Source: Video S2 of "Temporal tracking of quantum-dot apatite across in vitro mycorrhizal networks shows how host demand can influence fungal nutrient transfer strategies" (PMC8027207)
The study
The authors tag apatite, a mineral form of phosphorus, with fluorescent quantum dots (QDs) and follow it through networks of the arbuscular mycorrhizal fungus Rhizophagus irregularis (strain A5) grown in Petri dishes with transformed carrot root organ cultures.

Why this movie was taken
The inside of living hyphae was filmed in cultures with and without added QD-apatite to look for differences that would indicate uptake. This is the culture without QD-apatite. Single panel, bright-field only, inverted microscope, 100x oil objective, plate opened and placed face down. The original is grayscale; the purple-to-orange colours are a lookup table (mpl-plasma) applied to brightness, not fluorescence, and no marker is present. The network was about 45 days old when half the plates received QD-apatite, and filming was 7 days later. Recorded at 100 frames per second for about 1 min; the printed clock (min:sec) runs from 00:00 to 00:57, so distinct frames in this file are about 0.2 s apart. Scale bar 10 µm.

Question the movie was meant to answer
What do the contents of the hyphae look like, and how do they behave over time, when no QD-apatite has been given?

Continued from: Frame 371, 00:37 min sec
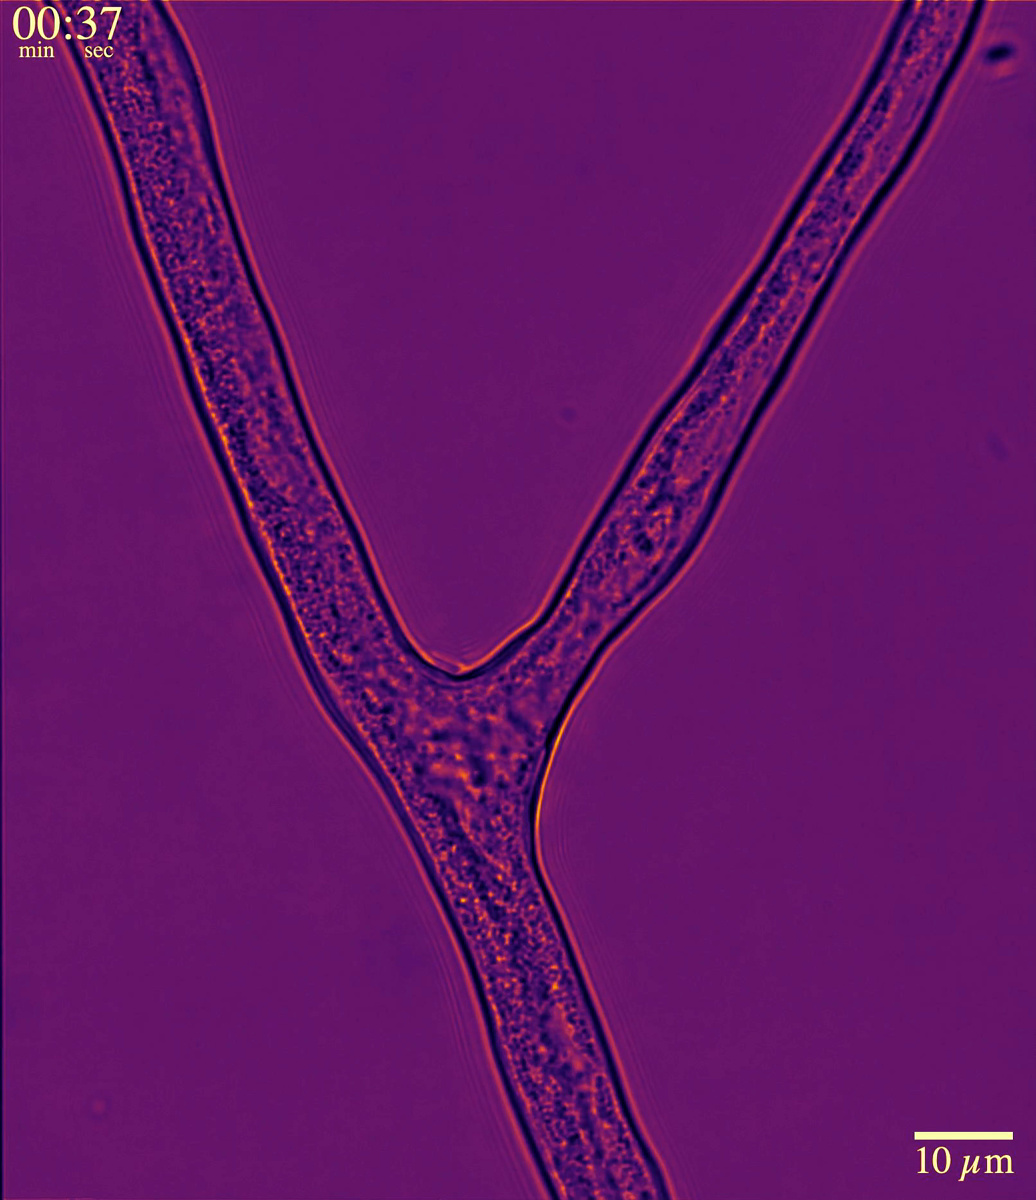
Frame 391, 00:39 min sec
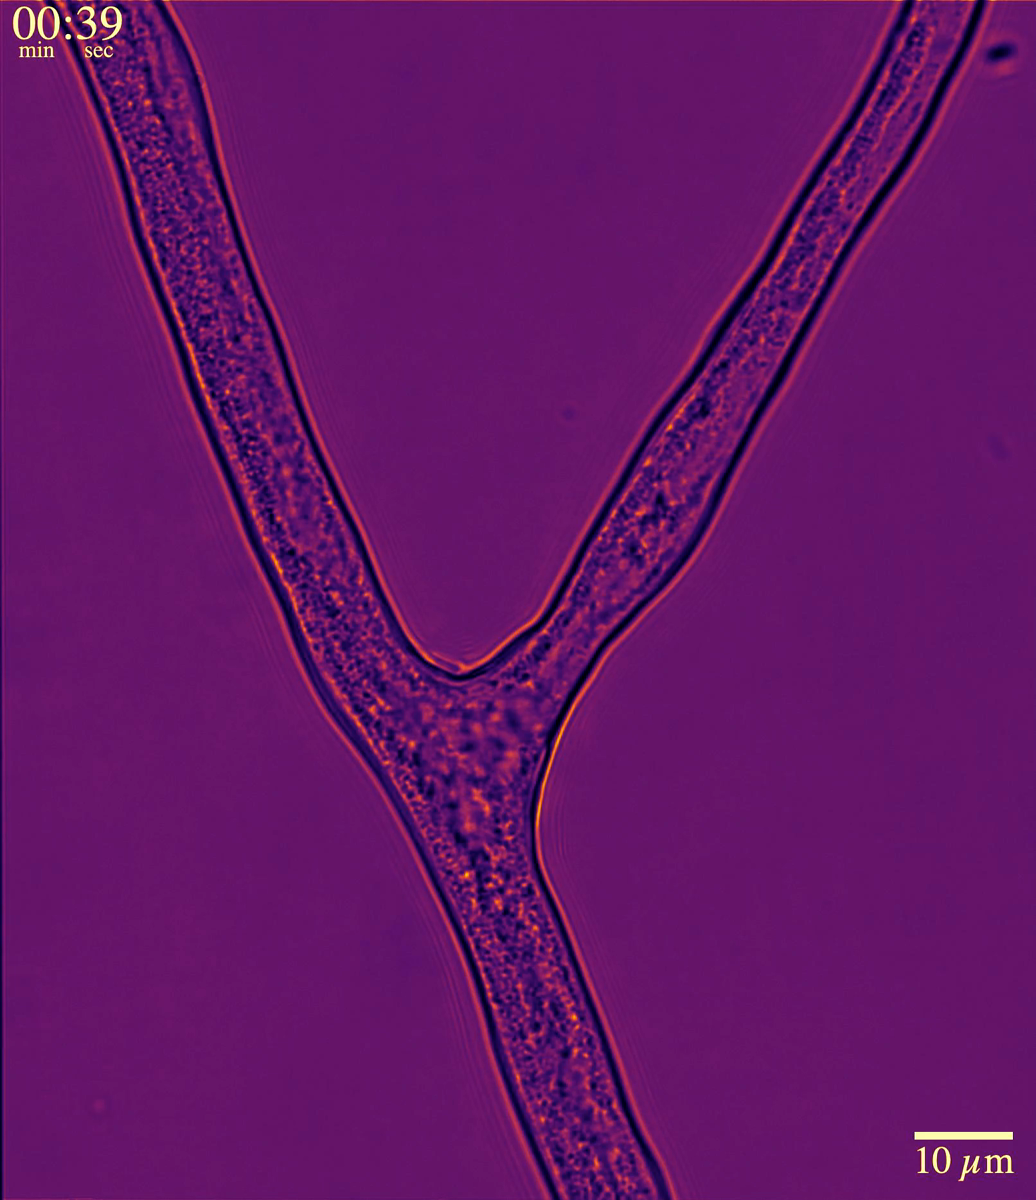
The fork's core is spilling into the trunk instead of staying confined to the junction. Over the first second or so, the slanting dark streaks at its lower edge break into shorter pieces, while a coarse, paler tongue extends several micrometres into the trunk with fine granules on both flanks. Dark fragments then lie farther from the fork. Cytoplasm at this lower edge leaves at about 2.7 µm/s, whereas the middle of the core moves only about 0.7 µm/s and its top hardly at all, so the trunk streams are drawing the core out from below. This supports a slowly exchanging core rather than a stagnant one.

In the right branch, the coarse clump in the swelling creeps a further 1–1.5 µm toward the fork, with clear cytoplasm following it down the outer side. Along the inner side, finer granules stream away from the fork at about 3.4 µm/s. The branch therefore sends cargo outward quickly and returns contents slowly, both within 8 µm of width. The left branch's fine-granule lane stays densely filled and supplies the outgoing streams at 3.5–3.7 µm/s.

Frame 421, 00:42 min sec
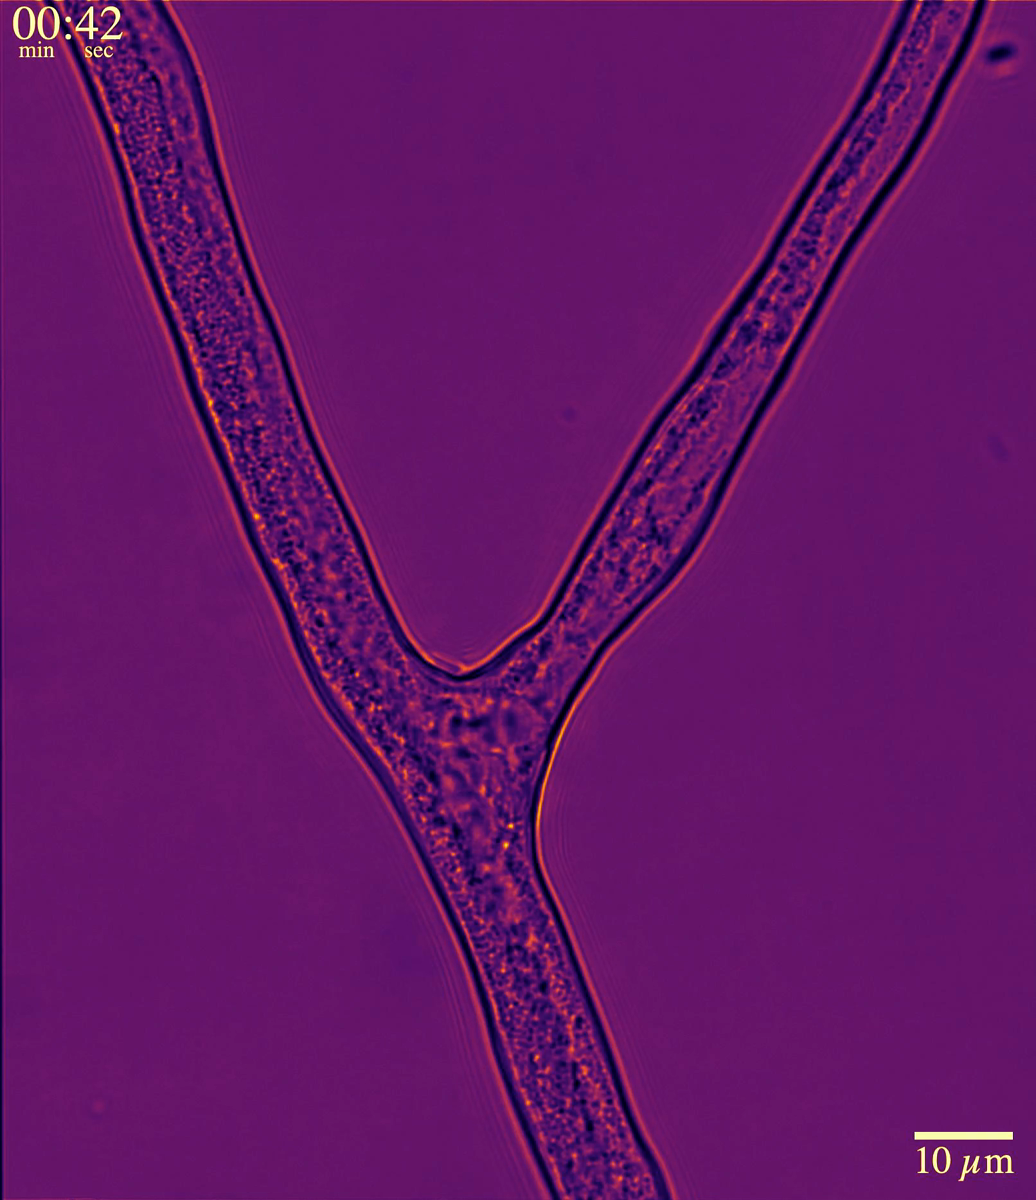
The fork's core is still exchanging its contents, and a rounded body lingers within it. For about the last 2.5 s a body about 3–4 µm across, first blurred and dark-centred and then pale with a dark rim, stays just below the crotch on the right-branch side, while the mottling around it rearranges. A vacuole would fit, and possibly a nucleus; bright-field cannot tell them apart. Its near-immobility, next to granules passing at about 3.4 µm/s along the outer wall, supports a sluggish core between faster lanes. Lower down, core cytoplasm continues to leave into the trunk at nearly 3 µm/s, and the dark fragments there have given way to paler, mixed cytoplasm.

In the right branch, a long clear region enters the upper part of the swelling. It follows the coarse clump down the outer side, creeping toward the fork at about 0.5 µm/s, so it is a new arrival and not the earlier lens returning. A vacuole moving with the slow lane is plausible, though a stretch of organelle-poor cytoplasm would look similar. The inner stream carries granules past it, away from the fork, at about 3.2 µm/s.

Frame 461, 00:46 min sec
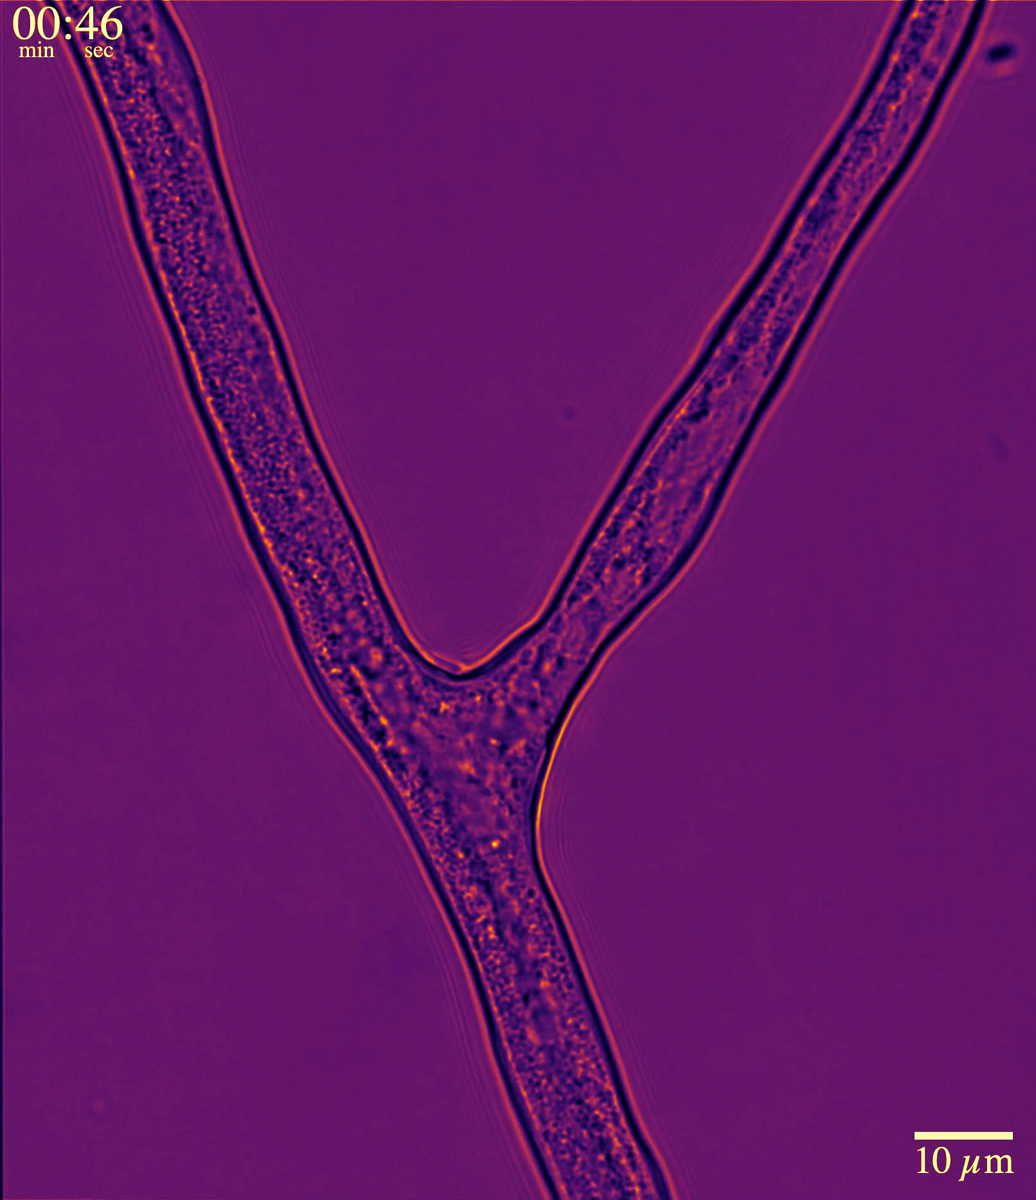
The fork's core is exchanging its contents again, while its boundary with the packed lane is carried into the trunk. The pale, rounded body below the crotch loses its outline within the first second, so it was either short-lived at this focus or moved on, and this interval cannot identify it. Coarse mottling then gives way to smoother cytoplasm sprinkled with small granules. A dark streak at the trunk entrance appears to move about 3 µm away from the fork in a little over one second. That supports export of cytoplasm along the core's edge, dragged by the packed lane at 3.3–3.4 µm/s, while most of the core moves less than 0.5 µm/s.

Where the left branch enters the fork, coarse dark bodies gather beside a thin refractile line within the packed lane along the outer wall. This lane therefore also carries mixed batches, not only fine granules.

In the right branch, the clear region settles into the swelling and lengthens to nearly 20 µm as the coarse bodies ahead of it creep on toward the fork at about 0.6 µm/s. The inner stream still runs the other way at about 3 µm/s. A deformable vacuole or a stretch of organelle-poor cytoplasm would both fit.

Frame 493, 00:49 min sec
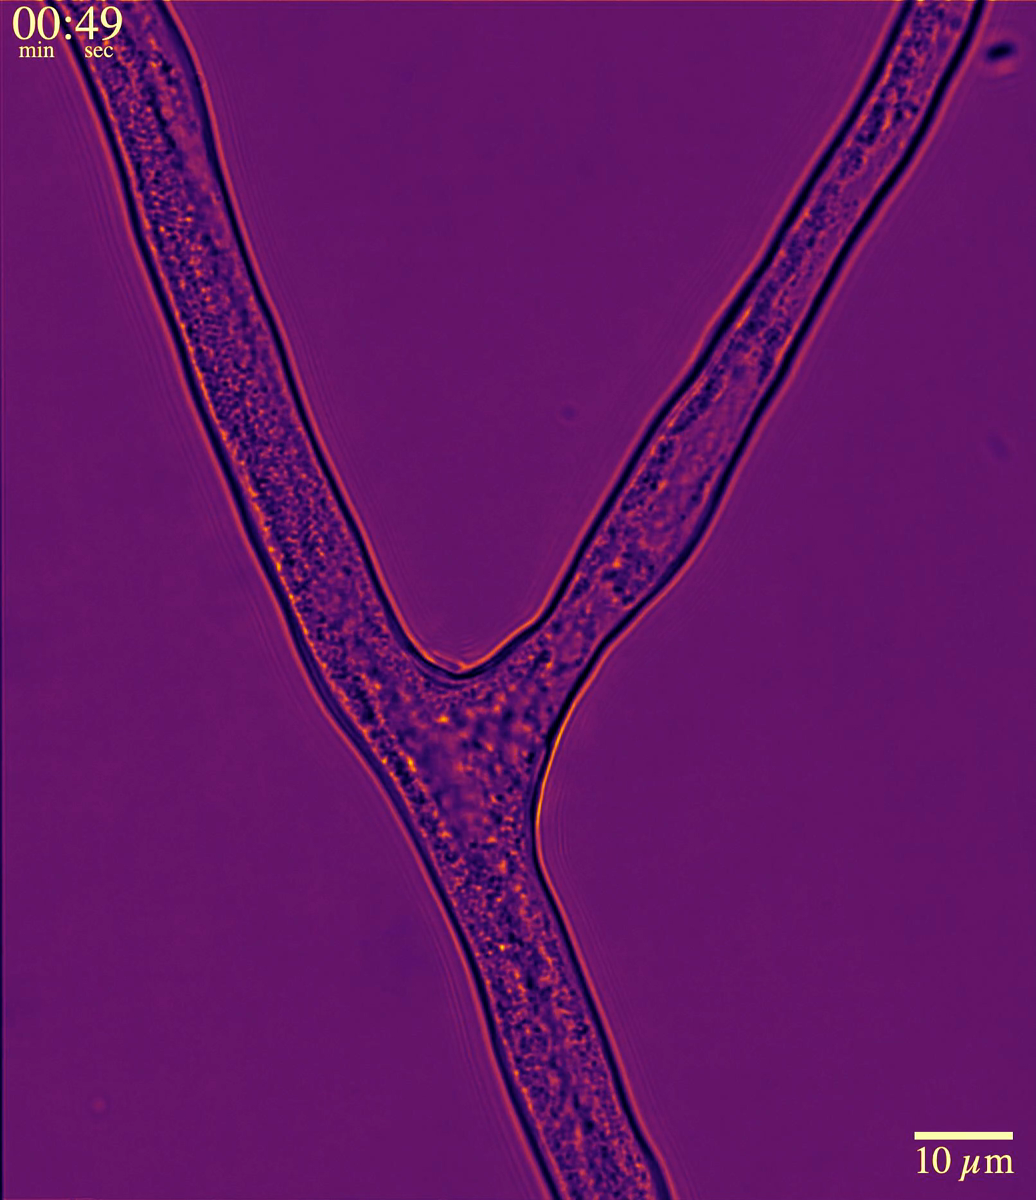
The left branch's packed lane continues to supply the junction. The coarse bodies that had gathered where this lane enters the fork now form a beaded dark column along the outer wall, reaching roughly 10 µm farther toward the trunk, while finer granules fill the branch behind them. That distance over about three seconds fits the lane's measured 3.3 µm/s.

The fork's core returns to coarse mottling within the first second and keeps rearranging. By the end it tapers to a point at the trunk entrance, where fine granules on both flanks come together and fill nearly the whole width. The two outgoing trunk lanes converge around it, at about 3.3 µm/s on the packed side and 2–3 µm/s on the other, while the core itself moves well under 1 µm/s.

In the right branch, coarse bodies stream away from the fork in clumps along the inner wall at about 3.2 µm/s, while others ahead of the clear region, at the swelling's lower end, creep toward the fork at 0.3–0.4 µm/s. The clear region moves with them, more slowly than before. It may be losing speed as it fills the swelling, or the whole outer lane may be slowing.

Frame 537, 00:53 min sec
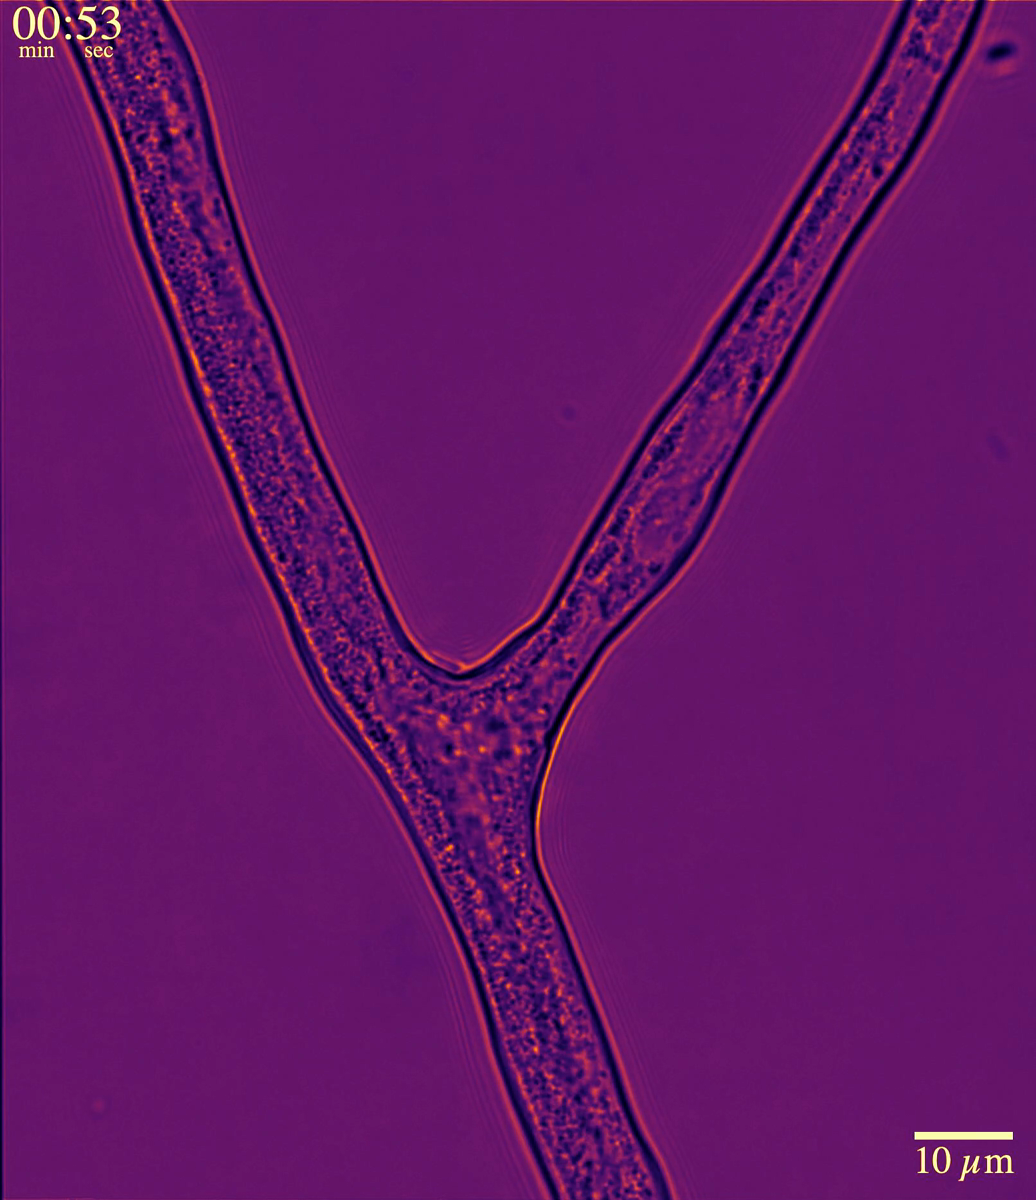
The fork's slow core extends into the trunk again while faster cargo flows past it. The beaded column of coarse bodies shifts a little farther along the outer wall within the first second, then disperses or leaves, and fine granules refill the lane, so this was another passing batch. Below the crotch, a few refractile bodies stay close together for about two seconds with little net movement, as expected of the sluggish core. Meanwhile, its pointed lower end becomes a coarse tongue with dark streaks, reaching roughly 7 µm farther into the trunk between granular flanks. This supports the core being intermittently drawn out by the converging streams, although replacement by similar cytoplasm remains possible.

In the right branch, the clear region in the swelling is now about 17–19 µm long, and its lower end shows a rounded, thinly outlined border. It still creeps toward the fork at 0.2–0.4 µm/s, pushing or following the coarse bodies ahead of it, while granules run past its inner side away from the fork at about 3 µm/s. The rounded edge strengthens the case for a deformable vacuole over a mere gap in traffic, though bright-field cannot confirm a membrane.

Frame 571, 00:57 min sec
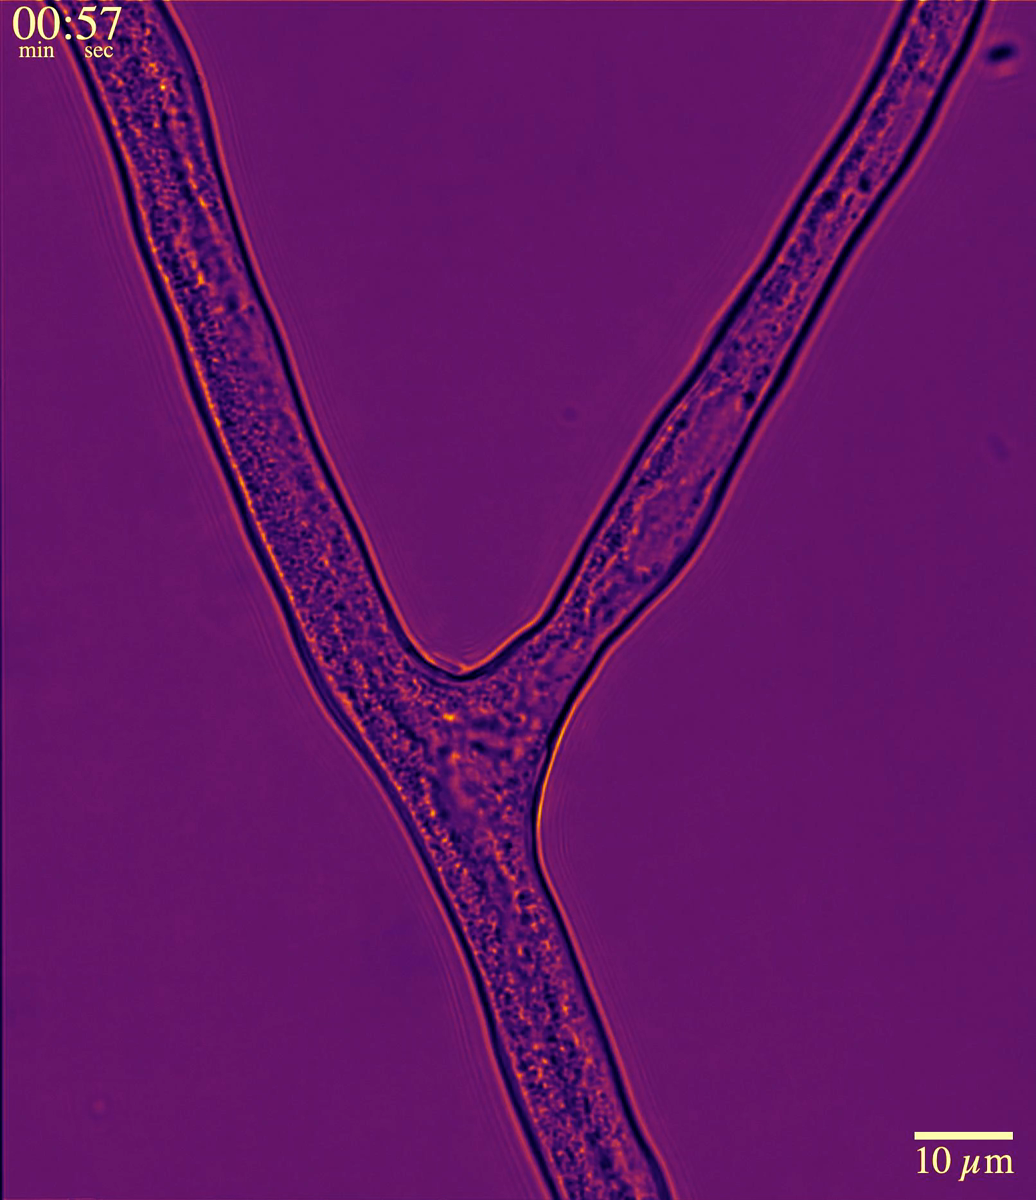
The hypha is still streaming as the recording nears its end, with every lane keeping its direction. The packed lane delivers from the left branch into the trunk at about 3.3 µm/s. On the trunk's right-branch side, where granules leave at about 2.2–2.5 µm/s, a refractile body can be followed for nearly 2 µm in about 0.6 s. By contrast, a refractile body just below the crotch drifts by only about 0.3 µm/s while neighbouring granules change, again showing a sluggish core. The coarse tongue at the trunk entrance gives way to mixed granules, either exported or replaced.

In the right branch, the clear region keeps its rounded lower end and creeps toward the fork at 0.2 µm/s or less, while granules along its inner flank leave the fork at about 3 µm/s. A slow-moving, deformable vacuole still fits, held back perhaps by the narrower tube ahead.

Without QD-apatite, then, living hyphae already carry dark and refractile bodies in changing batches, at different speeds and in opposite directions across one tube. Their mere presence could not demonstrate uptake.

